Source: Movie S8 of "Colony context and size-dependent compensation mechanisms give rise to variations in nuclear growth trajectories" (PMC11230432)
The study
The authors film colonies of human induced pluripotent stem cells (WTC-11 line, lamin B1 endogenously tagged with mEGFP) in 3D for two days, segment and track the nuclei, and ask how nuclear size and shape vary between cells and over time.

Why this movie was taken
It is one of a set in which nuclei are coloured by a single measured feature, here volume. It shows the untreated "Medium" colony, with no media change during imaging. These are not raw images: each object is a maximum projection of a 3D nuclear segmentation made by a deep-learning model from spinning-disk confocal stacks (20x/0.8 NA). Colour runs from cyan (400 µm³) to magenta (1200 µm³). Outline area can mislead about volume; trust the colour. Grey is not explained in the caption; it probably marks objects excluded from analysis, such as those touching the image edge. Tracking covers interphase only, because the lamina disassembles in mitosis. Stacks were taken every 5 min; distinct movie frames appear to be about 10 min apart. Clock in h:min; scale bar 100 µm.

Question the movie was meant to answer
How does nuclear volume vary over time and across the colony, and on what timescale?

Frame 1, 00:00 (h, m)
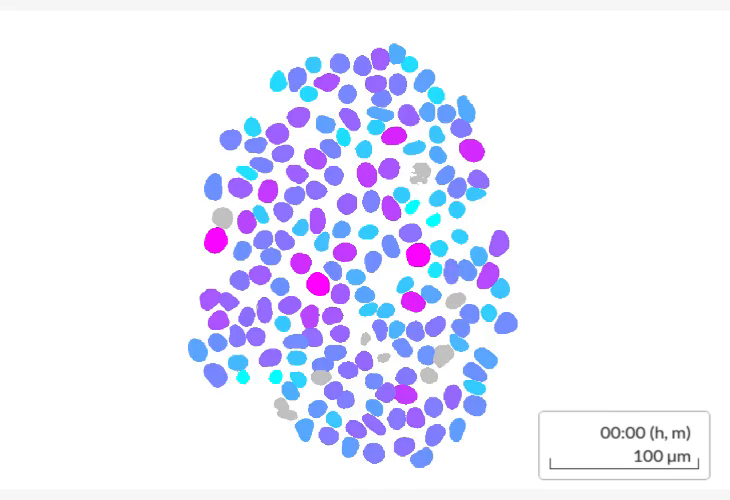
Human induced pluripotent stem cells grow here as a tightly joined, epithelial-like colony, and each object is the nucleus of one cell, outlined by its lamin B1 shell. Lamin B1 lines the inner nuclear membrane, so the tagged lamina reports the nuclear boundary until it disassembles at mitosis. In cycling cells generally, daughters rebuild small nuclei after division, then enlarge them through interphase as nuclear import brings in protein, the envelope expands and DNA replicates. The experiment asks whether volume here follows that hours-long cycle, depends on position in the colony, or also fluctuates faster.

At the start, about 170 scored nuclei span nearly the whole 400–1200 µm³ scale, half of them between roughly 650 and 850 µm³. The largest often sit beside much smaller ones, in the interior and at the rim, as expected if neighbouring cells cycle out of step. Small nuclei are somewhat commoner in the right-hand interior, so local crowding or partial synchrony may also contribute. A few of the smallest lie close together and could be recent sisters, though one frame cannot show their lineage. Several excluded objects lie inside the colony; the ragged one may be a dividing or dying cell, or a failed segmentation.

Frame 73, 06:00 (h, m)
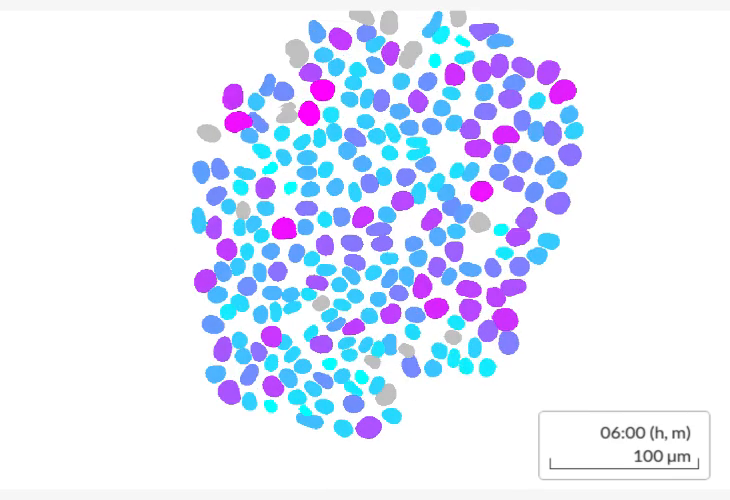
Many cells have probably grown through late interphase and divided, shifting the colony from mostly intermediate nuclei toward small ones. In the lower colony, nuclei first enlarge over about four hours. Gaps and ragged, excluded objects then appear among them near 05:00, and by 06:00 crowded small nuclei occupy much of that region. The left and upper interior follow a similar course, somewhat earlier. Total nuclear number has clearly risen, so division explains this better than shrinkage alone, although crowding could also limit volume. The excluded objects fit lamina disassembly, but death or failed segmentation could look alike.

Toward the right flank, where small nuclei were common at the start, many are now intermediate or large, as expected if younger cells have grown. Neighbours are therefore less independent than I first suggested: the cycle looks partly synchronous by region, perhaps through shared ancestry, with large nuclei still scattered among small ones. The colony has meanwhile spread and shifted, its upper margin reaching the field edge.

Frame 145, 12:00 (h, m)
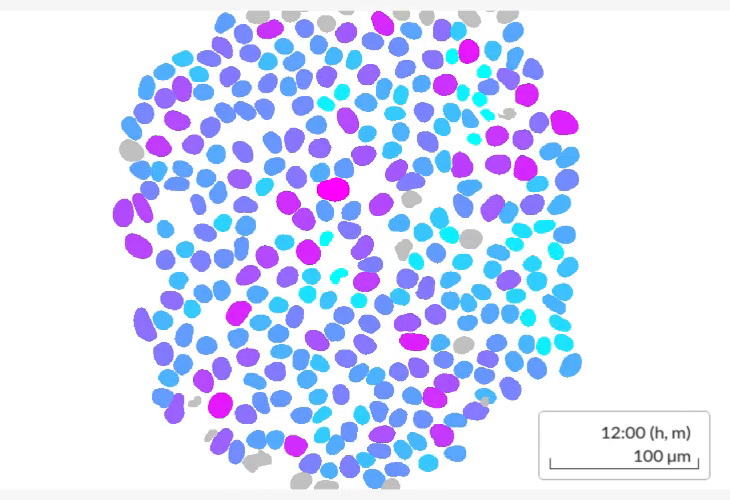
The cells that were small at 06:00 have mostly advanced through interphase: across the left, upper and lower colony, their nuclei enlarge gradually over six hours into the intermediate range, with few very small ones left. Nuclear import, envelope growth and DNA replication probably drive this rise. The colony spreads at the same time, so easing of crowding could contribute.

The right flank moves in the opposite direction, but from its lower end upward. The lower flank already mixes very large nuclei with newborn-sized ones at 08:05, and ragged, excluded objects give way to clusters of very small nuclei there by about 09:25. The upper flank stays intermediate to large until about 11:00, when small nuclei begin to replace its large ones too; by 12:00 small nuclei line much of the flank. Division probably causes this staggered reset, which supports regional synchrony over a fixed centre-to-edge pattern. A smaller group of probable newborn nuclei appears near the centre from 11:00.

Cells also differ individually: one interior nucleus stays among the largest from about 08:00 to 12:00 without visibly dividing, so it may have a longer cycle, a larger starting volume or extra DNA.

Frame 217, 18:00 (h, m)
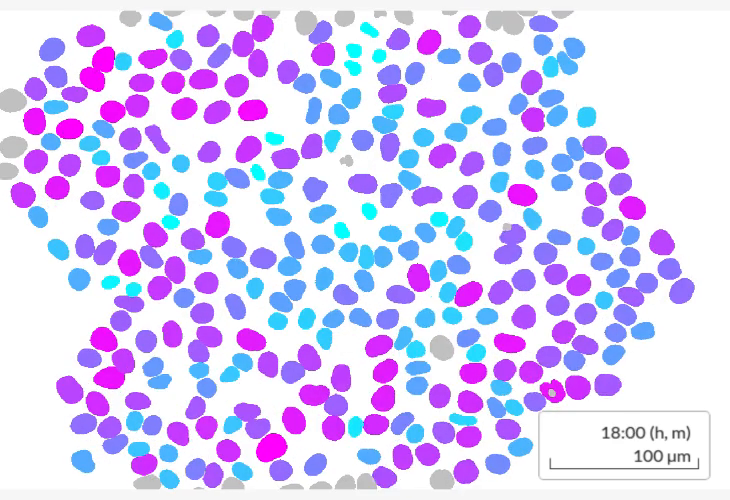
Most cells outside the centre are now deep into interphase, and their nuclei keep growing. In the upper left and lower colony, nuclei rise steadily from intermediate at 12:00 to many near the top of the scale by 17:00–18:00. The lower colony probably divided around 05:00–06:00, so its growth phase lasts about 12 hours, which suits cell-cycle growth better than minute-scale fluctuation. Small nuclei scattered among the large ones may mark the first divisions of the next round.

The lower right flank, probably newborn at 12:00, has grown to intermediate or larger. The centre has joined the reset: small nuclei accumulate there from about 14:00 and form a band toward the upper margin by 18:00.

The colony widens on both sides and nuclei space out, so flatter, less crowded cells may contribute, though small central nuclei persist. Some excluded fragments overlap intact nuclei, suggesting debris from dying cells above the layer rather than mitosis.

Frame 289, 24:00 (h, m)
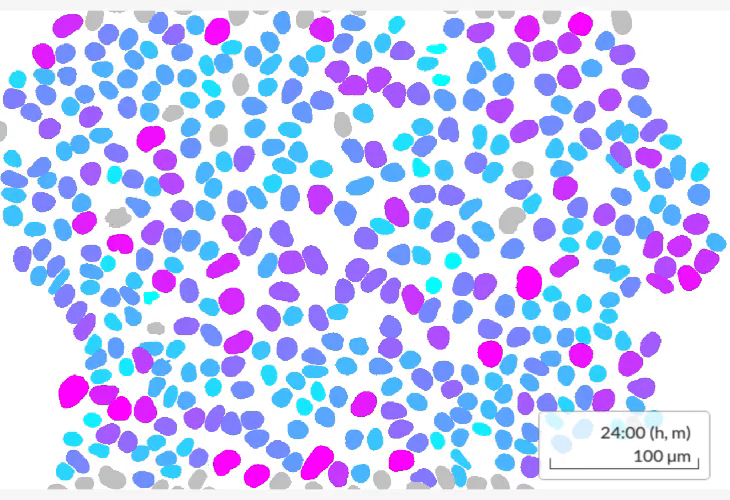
Most of the outer colony has passed through another round of division, so many small nuclei have replaced the large ones of 18:00. In the upper left, large nuclei thin out from 19:00 and small to intermediate ones predominate by 22:00–23:00. The lower interior resets over a similar period, roughly 13–16 hours after its earlier reset, and the lower right flank follows at 21:00–22:00 with a cluster of very small nuclei. Nuclear number rises clearly, supporting division over shrinkage; the small nuclei scattered at 18:00 were probably its first products.

The centre again runs out of phase: its small nuclei grow to intermediate or larger by 24:00. Resets spread over hours show that synchrony is only partial, and clusters still large at the lower left and right tip probably mark later-cycling cells.

Several excluded interior nuclei are smooth and intact, so exclusion cannot simply be read as mitosis or death.

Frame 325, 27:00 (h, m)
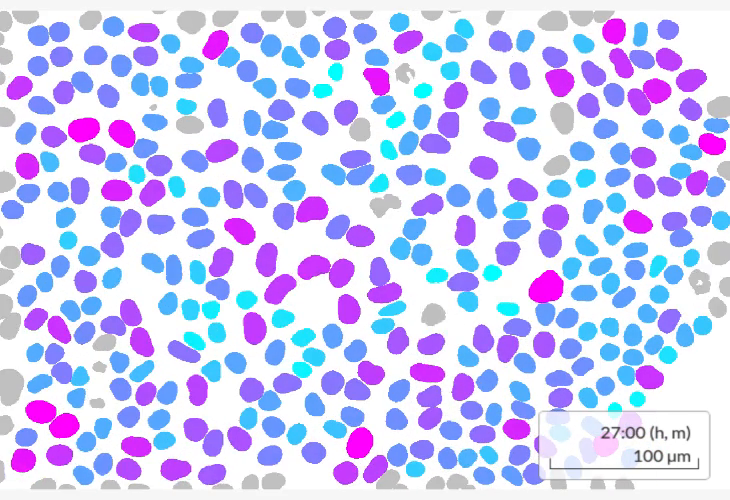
Several late-interphase cells divide during these three hours, and the division step can now be followed locally. In the left interior, a large, notched nucleus beside a ragged excluded object disappears by 24:30, and very small nuclei appear in the gap by 25:00; which object produced them is unclear. Just toward the centre, neighbouring large nuclei vanish over 25:30–27:00 as a cluster of very small ones replaces them. The upper centre follows around 26:30–27:00. Volume thus resets within roughly an hour, while regrowth takes many.

Regrowth itself is uneven: newborn nuclei gain about 150 µm³ in their first hour, probably as nuclear import restarts and the envelope re-expands, whereas older interphase nuclei add only a few tens of µm³ per hour. The upper left and lower interior enlarge modestly after their reset, and the central arc nears the top of the scale.

Large nuclei persist at the lower left, and one nucleus in the right interior has stood at the top of the scale since about 19:00 without dividing. The colony now overruns both sides of the field, so the right tip's fate is partly hidden. Excluded nuclei lining the new borders support edge contact as one reason for exclusion.

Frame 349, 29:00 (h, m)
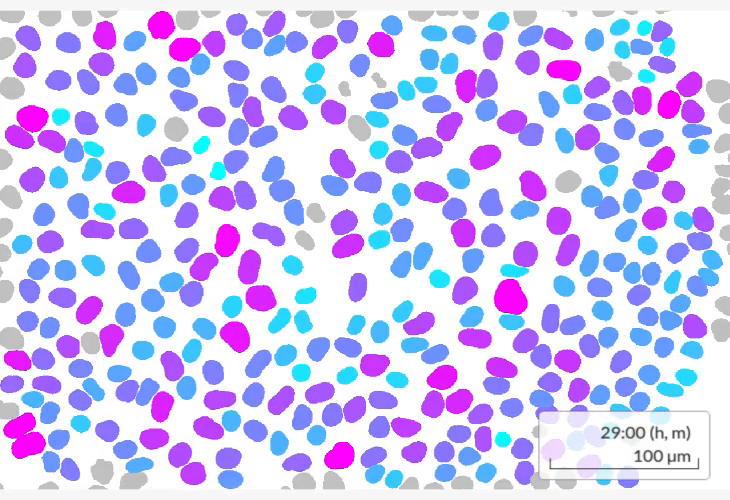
Mitosis can now be followed cell by cell. Near the right flank, one late-interphase nucleus becomes notched at 27:20 and is gone by 27:40, leaving a gap until two very small nuclei appear on either side at 28:20. Both enlarge visibly by 29:00, supporting fast early regrowth as the rebuilt envelope resumes import. Large nuclei in the centre and upper centre also notch before vanishing. In other cells, spindle microtubules indent the envelope before lamina breakdown, which probably explains the shape.

At those two sites, paired small excluded objects stand at 29:00, so some excluded objects are probably newborn nuclei. The central arc is resetting one cell at a time rather than together, while the upper left and lower interior continue slow growth.

The giant nucleus in the right interior changes outline repeatedly but stays at the top of the scale without dividing, as it has for about ten hours. Having climbed there gradually between 15:00 and 19:00 through ordinary interphase growth, it looks like a cell held late in its cycle. Two small nuclei stay beside it and grow little, perhaps because they are confined.

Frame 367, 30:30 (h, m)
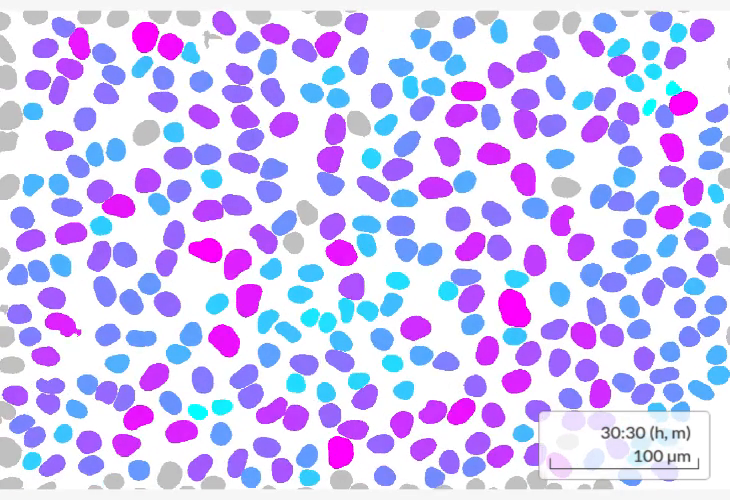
Late-interphase cells keep dividing one by one, and several reset their nuclear volume within about 45 minutes. At the upper left, a very large nucleus is replaced by an excluded object at 29:15 and is gone by 29:30; two very small nuclei occupy the site by 30:00 and are enlarging by 30:30. Near the upper right margin, another large nucleus takes the same path between 29:30 and 30:30. In the centre, a gap fills with newborn-sized nuclei at 29:30.

The left interior catches the entry step: two large nuclei become lobed and then vanish, one after brief exclusion, with no daughters yet visible. An excluded neighbour, smooth until 29:45, turns ragged and disappears too, so exclusion can precede apparent mitosis.

Two very small left-interior nuclei enlarge over 90 minutes, while nearby intermediate ones barely change, again consistent with rapid import-driven expansion after mitosis. The giant nucleus remains undivided between its small neighbours.

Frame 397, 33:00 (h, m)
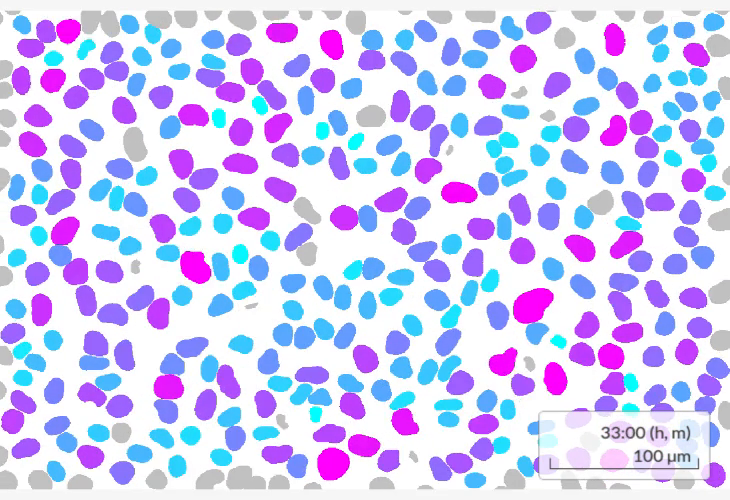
Late-interphase cells keep dividing, often beside one another but not at the same moment. In the right interior, one large nucleus is already notched at 30:30, disappears by 30:55 and is replaced by two very small nuclei by 31:45. Just above, two large nuclei are lost in succession, and two newborn-sized pairs appear about 25 minutes apart. Adjacent large nuclei in the left interior also go one after another; the last notches at 32:35 and by 33:00 leaves a gap with an excluded sliver, perhaps residual lamina or debris. Shared ancestry could set this loose timing.

The central and upper-right cells that divided earlier now enlarge together, though most stay in the lower part of the scale after 2.5 hours, so the fast early expansion has probably given way to slower growth. The first right-interior pair already differs, one enlarging more than its presumed sister.

The giant nucleus still does not divide. Its two small neighbours have grown modestly, so they look slow rather than arrested.

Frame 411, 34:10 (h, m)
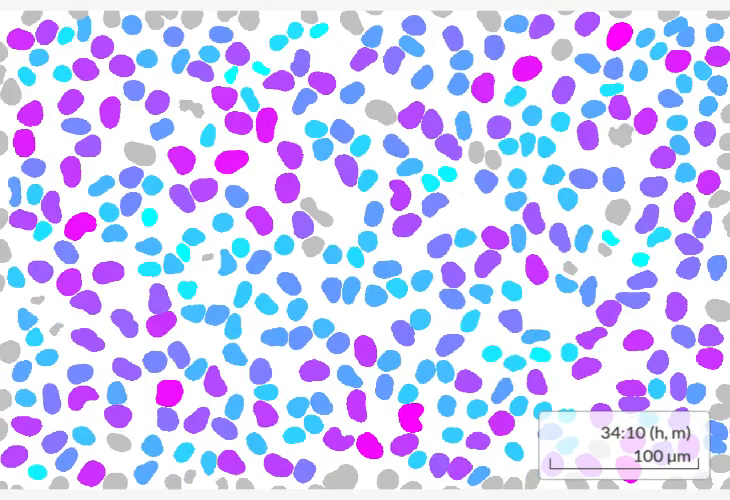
The giant nucleus in the right interior, at the top of the scale since about 19:00, has entered mitosis at last: it elongates and indents by 33:45, loses its score and turns ragged at 33:50, and is gone by 34:00, leaving a gap still empty at 34:10. Lamin B1 fluorescence of the same colony shows the protein spread through this cell around a dark chromosome mass, as in mitosis rather than death. Its cycle was therefore delayed, not permanently arrested; it had remained undivided for at least 19 hours.

Its large neighbours show the sequence more fully. Below it, one nucleus indents at 33:10, becomes ragged at 33:25 and vanishes by 33:35; two very small nuclei stand at the site by 34:00 and have begun enlarging by 34:10. Above, two adjacent nuclei break down about 10 minutes apart, and by 34:10 four small objects, two scored and two excluded, probably represent their daughters. Another nucleus nearby is excluded while smooth, then turns ragged and vanishes, consistent with exclusion starting before complete lamina loss.

This flank is therefore resetting in close succession, while most interphase nuclei elsewhere gain only about 30 µm³ per hour.

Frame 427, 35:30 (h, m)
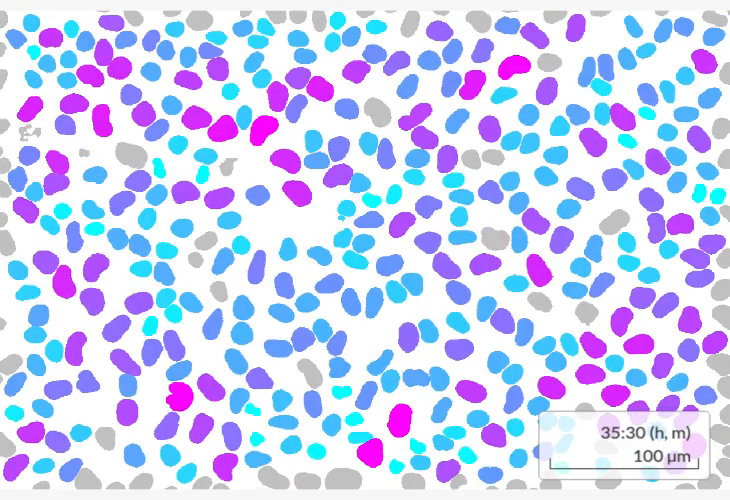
The reset now spreads beyond the right flank as late-interphase cells elsewhere enter mitosis in quick succession. Near the right border, one large nucleus is still intact at 34:35, ragged and excluded at 34:50, gone at 35:05 and replaced by two very small nuclei by 35:30. Its neighbour, already ragged at 34:10, leaves a newborn pair by 34:50 that is enlarging by 35:30. In the upper left interior and lower centre, further large nuclei give way to very small ones. Others vanish late near the upper right margin and in the centre, with no daughters yet.

The two small excluded objects from 34:10 appear as scored, very small nuclei by 34:25 and then enlarge, supporting my reading that they were newborn.

The giant nucleus divides: lamin B1 fluorescence of the same colony shows one cell with dispersed lamin until about 35:00, then two envelopes forming on either side of it, which appear as two excluded objects at 35:10 and enlarge by 35:30. The passage took about 85 minutes, against a typical 45, so its spindle probably needed longer to align its chromosomes. Without scored volumes, the daughters' sizes and DNA content remain unknown.

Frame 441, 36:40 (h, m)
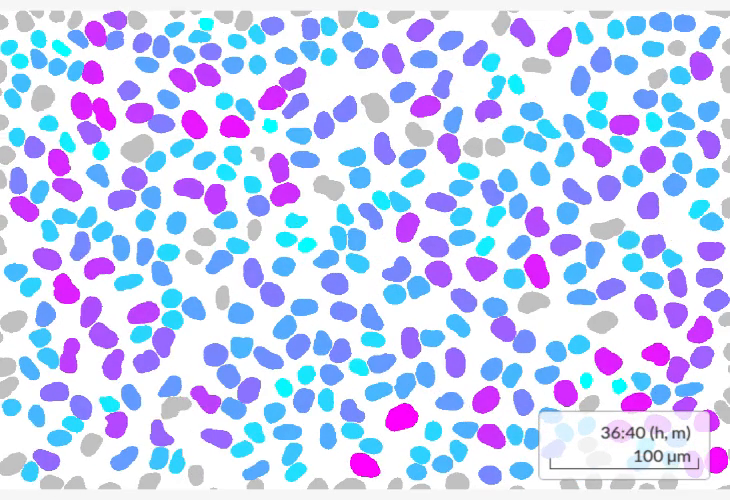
Late-interphase cells keep dividing across the colony, and excluded objects can now be tied more firmly to mitosis. In the lower centre, one smooth excluded nucleus becomes ragged at 35:40, splits into two fragments and yields a pair of very small scored nuclei by 36:15. Another, in the right interior, is gone by 35:40; two small excluded objects at 36:05 are scored ten minutes later and then enlarge. These cells probably lost their scores shortly before lamina breakdown and regained them once their daughters rebuilt envelopes.

In the lower right cluster, one large nucleus is excluded at 36:05, vanishes by 36:15 and leaves two very small nuclei by 36:40. Its large neighbours stay intact, so local synchrony remains loose. The central gap also gains newborn-sized nuclei.

Notching does not always mean imminent division: a lower-left nucleus stays indented for an hour before exclusion. The giant nucleus's two daughters expand but remain unscored, so exclusion can outlast envelope rebuilding.

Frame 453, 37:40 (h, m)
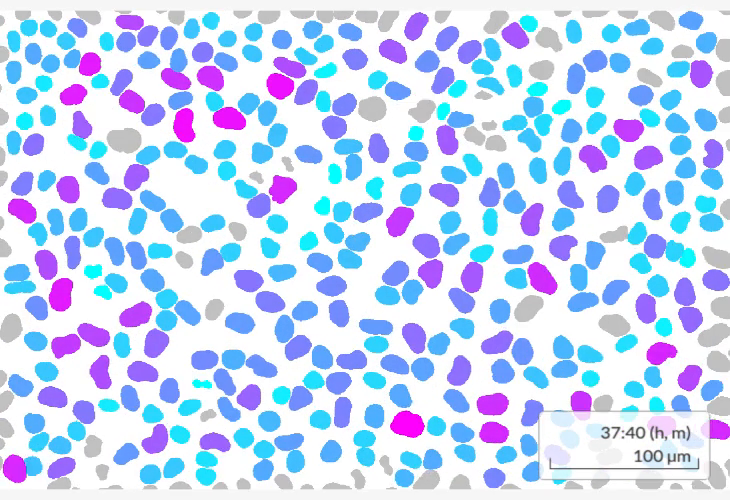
Late-interphase cells on the left flank now join the reset, and their passage through mitosis has a similar tempo. In the left interior, one large nucleus turns ragged and excluded at 36:50, is absent from 37:00 to 37:20, reappears as a small excluded object at 37:30, and is a pair of very small scored nuclei by 37:40. Below it, an indented nucleus turns ragged at 37:10; by 37:40 a tiny scored nucleus and a small excluded object occupy the site, probably its daughters. Their lamina is undetectable for roughly 20–40 minutes, as expected if dispersed lamin B1 reassembles around separated chromosomes.

Several large upper-left nuclei disappear too, as does one near the lower margin, where a small excluded pair now stands. Large nuclei are therefore scarcer, while many nuclei elsewhere barely change. A deeply notched left-flank nucleus remains intact throughout, confirming that shape alone does not predict entry. The giant nucleus's daughters are still unscored.

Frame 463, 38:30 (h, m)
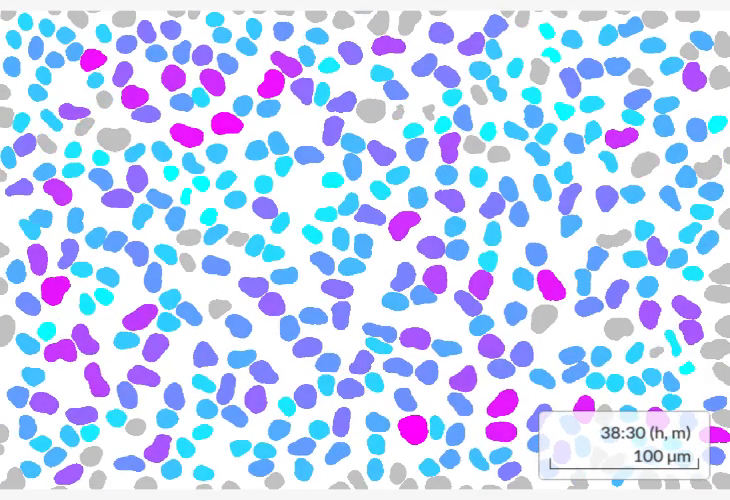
Late-interphase cells keep entering mitosis, and they do so from different nuclear volumes. In the right interior, two intermediate-to-large nuclei indent, lose their scores by 37:55 and 38:05, turn ragged, and disappear within about 20 minutes of exclusion. The larger nucleus beside them stays smooth and intact, so no single volume threshold appears to trigger division; birth size and growth history probably also matter.

Other large nuclei break down in the left interior and on the left flank. Lower on the right flank, one is ragged by 37:55. Two small objects near its site at 38:30, one unscored, could be daughters, although crowding makes the pairing uncertain.

Earlier divisions are completing. Several very small scored nuclei fill the left-interior gap by 38:30, and a small excluded pair replaces an upper-central nucleus lost after 37:40. The left-flank newborn pair has enlarged, consistent with rapid import into rebuilt envelopes, while most interphase nuclei barely change.

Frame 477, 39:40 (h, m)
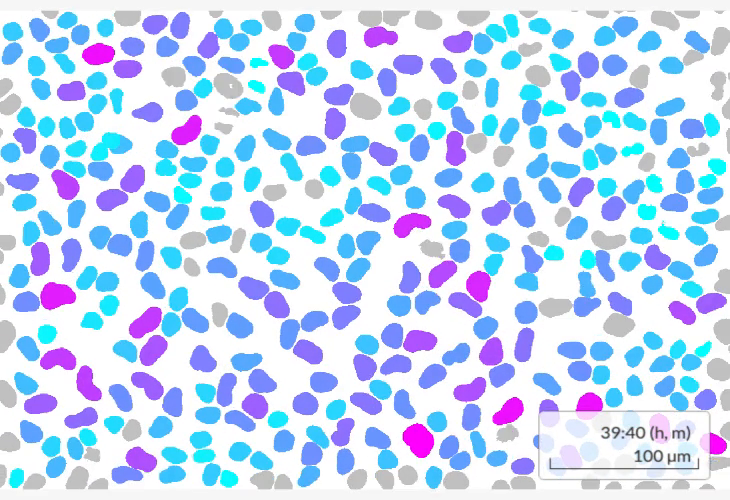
The upper-left group of late-interphase cells, which kept some of the colony's largest nuclei, now enters mitosis in rapid succession. One large nucleus is lost between 38:40 and 38:55, and two very small scored nuclei stand at its site by 39:40; another disappears by 39:30. Between 39:30 and 39:40 three neighbours lose their scores almost together: one is still smooth, one perforated and one reduced to fragments, probably successive stages of lamina breakdown. Shared ancestry could align them, but in a colony with so many divisions such a close trio can also arise by chance, and two large neighbours remain intact.

The right interior continues its staggered course. A large nucleus there elongates and indents by 38:55, is excluded at 39:05 and is gone by 39:15, with no clear daughters yet. Above it, two small excluded objects at 38:40 become scored newborn-sized nuclei by 38:55 and later enlarge. Several smooth excluded nuclei persist throughout, so exclusion alone still does not identify mitosis.

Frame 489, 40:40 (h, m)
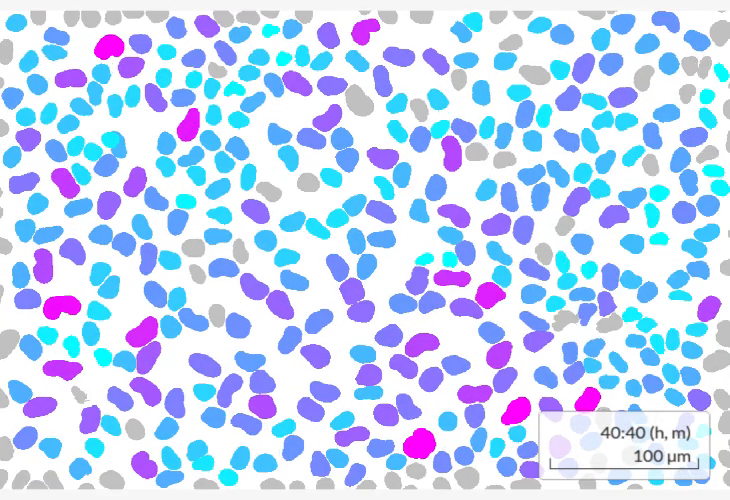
Late-interphase cells of the upper-left group complete the division wave caught at 39:40: their perforated and fragmented nuclei are gone, and very small scored nuclei fill the area from about 40:20. Another large nucleus beside them is also lost.

In the right interior, two small excluded objects at 39:50 are scored at 40:00 and then enlarge; they are probably the missing daughters of the nucleus lost by 39:15. In the lower colony, a nucleus ragged at 39:40 gives a small excluded pair at 40:10, scored ten minutes later. This repeats the tempo of lamina reassembly and early import-driven growth.

New entries continue. On the left flank, an indented nucleus is excluded at 40:30 and reduced to a sliver by 40:40. Two neighbouring right-interior nuclei, smooth but excluded for at least an hour, turn ragged together, so long exclusion may still precede mitosis. A right-border nucleus is excluded only transiently, probably by edge contact. Many other nuclei change little.

